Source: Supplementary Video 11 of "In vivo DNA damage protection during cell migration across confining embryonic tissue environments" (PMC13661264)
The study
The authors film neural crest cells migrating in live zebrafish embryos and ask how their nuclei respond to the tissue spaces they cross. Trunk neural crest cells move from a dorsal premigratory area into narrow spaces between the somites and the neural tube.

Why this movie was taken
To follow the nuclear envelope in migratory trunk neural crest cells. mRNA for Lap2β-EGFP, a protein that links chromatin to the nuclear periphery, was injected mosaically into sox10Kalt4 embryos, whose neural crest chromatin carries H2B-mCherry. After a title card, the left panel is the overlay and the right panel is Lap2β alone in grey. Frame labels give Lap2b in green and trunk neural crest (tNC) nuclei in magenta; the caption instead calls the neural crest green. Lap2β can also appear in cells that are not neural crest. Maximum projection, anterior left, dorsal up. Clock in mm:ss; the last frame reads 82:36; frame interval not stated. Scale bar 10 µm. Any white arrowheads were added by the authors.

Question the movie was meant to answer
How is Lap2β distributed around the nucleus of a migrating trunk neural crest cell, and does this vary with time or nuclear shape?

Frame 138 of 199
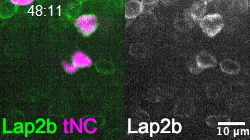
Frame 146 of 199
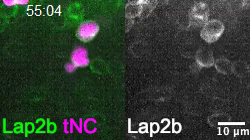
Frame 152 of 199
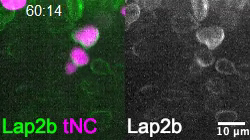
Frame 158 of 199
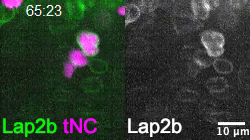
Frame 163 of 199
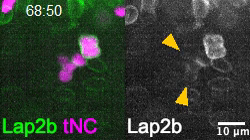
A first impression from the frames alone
A nucleus appears to move out of its Lap2β-rich shell into a Lap2β-poor bud, and a rim is visible again afterwards. Seen: from 48:11 to 68:50 the chromatin-filled bud has little Lap2β, while the body keeps a Lap2β edge that crosses the neck like a partition. By 70:33 the body has emptied into the lobes and almost no rim is visible. A faint closed rim is back at 80:01 and a thin, nearly even one at 82:36. Known: nuclear blebs in other cells can be poor in lamina and lamina-associated proteins, and are usually small side-pockets. Inference: here the bleb-like compartment may become the route for the whole nucleus, so the envelope would be remodelled during passage rather than stretched as one shell. Caveat: H2B-mCherry also dims and recovers, so depth or tilt explains part of the disappearance and return of the rim.

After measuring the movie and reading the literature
Lap2β dips at the front of squeezing nuclei
In two of four squeezes in this film the leading part of the nucleus clearly carries less of the envelope protein Lap2β, as the authors report, but in the squeeze flagged here the bud is about as dim as the far end of the body and the rim's return is mostly a change in how brightly the whole nucleus is seen.

Neural crest nuclei squeeze between somite and neural tube. The flagged idea is that one nucleus left a Lap2β-rich shell through a Lap2β-poor bud and then regained a rim. The tests that would decide this (z-stacks, a membrane marker, a lamin label, photoconversion, a second Lap2β movie) cannot be run here. 

Four squeezes by two crest nuclei can be followed. A clearly Lap2β-poor front appears in two of them: nucleus 1 early, where front/rear Lap2β per H2B falls from 0.91 to 0.24 within about 6 min and is 0.85 by about 28 min, and nucleus 2 at the very end, with only two time points. Nucleus 2, as a dumbbell, is only weakly front-poor (0.65-0.90). The flagged squeeze is front-poor only in its last two frames; before that the ratio has the opposite sign (1.1-2.1). 

In the flagged squeeze the bud does look poor: raw and free-edge Lap2β are lower than in the body. But its H2B is lower as well, and Lap2β per H2B matches the body until frame 160. The body's rear end is as dim as the bud. A body rich in Lap2β is therefore not supported. This test has limits: body H2B is clipped, small buds hold more envelope per chromatin, and blebs can have low DNA density. 

The 'partition' at the neck is real and stationary for about 20 min, at mostly about twice the brightest remaining edge. Two sheets pressed together would give about that, and the other squeezes also show a local neck peak. A fold is the simplest reading. 

The rim does not vanish: a weak edge is present throughout 70-78 min. At its return Lap2β rises 2.3-fold and H2B 1.9-fold, so most of the change is shared, with a small unexplained excess of Lap2β. 

The source paper already reports front depletion, recovery and easier passage, citing this movie. Reviewers found the averaged effect small; the authors toned it down and cited earlier in vitro front depletion. Lamina gaps at the nuclear tip with extruded chromatin are known in dendritic cells. The Extended Data figure itself could not be viewed. 

Verdict: partly confirmed, core in the paper. Seen: front depletion in two of four squeezes and a neck line. Untested: cause, mechanism, and any rebuilding of the envelope.

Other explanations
A. First reader: the nucleus exits a Lap2β-rich shell through a Lap2β-poor bud and rebuilds a rim. For: first squeeze, where a bright rear rim shrinks as a dim front lobe fills; lower free-edge Lap2β in the bud and the last two frames of the flagged squeeze. Against: body rear as dim as bud; rim never vanishes; no left-behind shell seen; fits at most 2 of 4 squeezes. About 15%. 
B. Neck line is real Lap2β accumulation. For: stationary for about 20 min; some frames up to 2.7x. Against: mostly about 2x, as expected for a fold; in the first squeeze the partition (128-185) is below the rear rim (166-209), and in the dumbbell it (138-164) is close to the tip rims (111-155). It clearly exceeds the rest of the rim in 2 of 4 squeezes. About 10%. 
C. Bleaching. Other bright Lap2β nuclei fall about 24% over the movie; too slow for the drop at 17-25 min. Minor part. 
D. Depth alone explains the first squeeze too. H2B is level front to rear, but clipped. About 10%.

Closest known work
Nearest, opened: PMC13661264 (source). Same: front depletion, recovery, idea that it eases passage. Left as new: only a stationary neck line in the flagged squeeze, most likely a fold. 
PMC4796365 (opened at passages): lamin A/C and B staining interrupted in 87% of dendritic cells in 2 µm constrictions, at the nuclear tip in 97%, chromatin extruding beyond it, proposed to ease passage. Differs: fixed cells, lamins, in vitro. 
PMC11883270 (opened at passages): blebs have about half the body's DNA density while lamin B varies; so a dim-H2B bud may be a bleb as well as a deeper lobe. 
PMC12669966 (abstract only): lamin B loss in blebs depends on rupture. 
PMC7195445 (abstract only): emerin and front-rear nuclear polarity. 
PMID 27013426: cited by the authors for Lap2β front depletion in vitro; not opened.

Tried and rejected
Neck accumulation: argued for at first, then weakened by a check, where the line is mostly about 2x the brightest other edge and local neck peaks occur in the other squeezes, including the dumbbell, which I had first taken as lacking one. Protein loss at 17-25 min: H2B clipping prevents the claim. Automatic bud/body split failed in about half the frames (one peak found) and its neck values are uneven (24-71) because the cut often misses the line; line profiles replace it. Rupture: BAF and cGAS movies only sampled by eye.

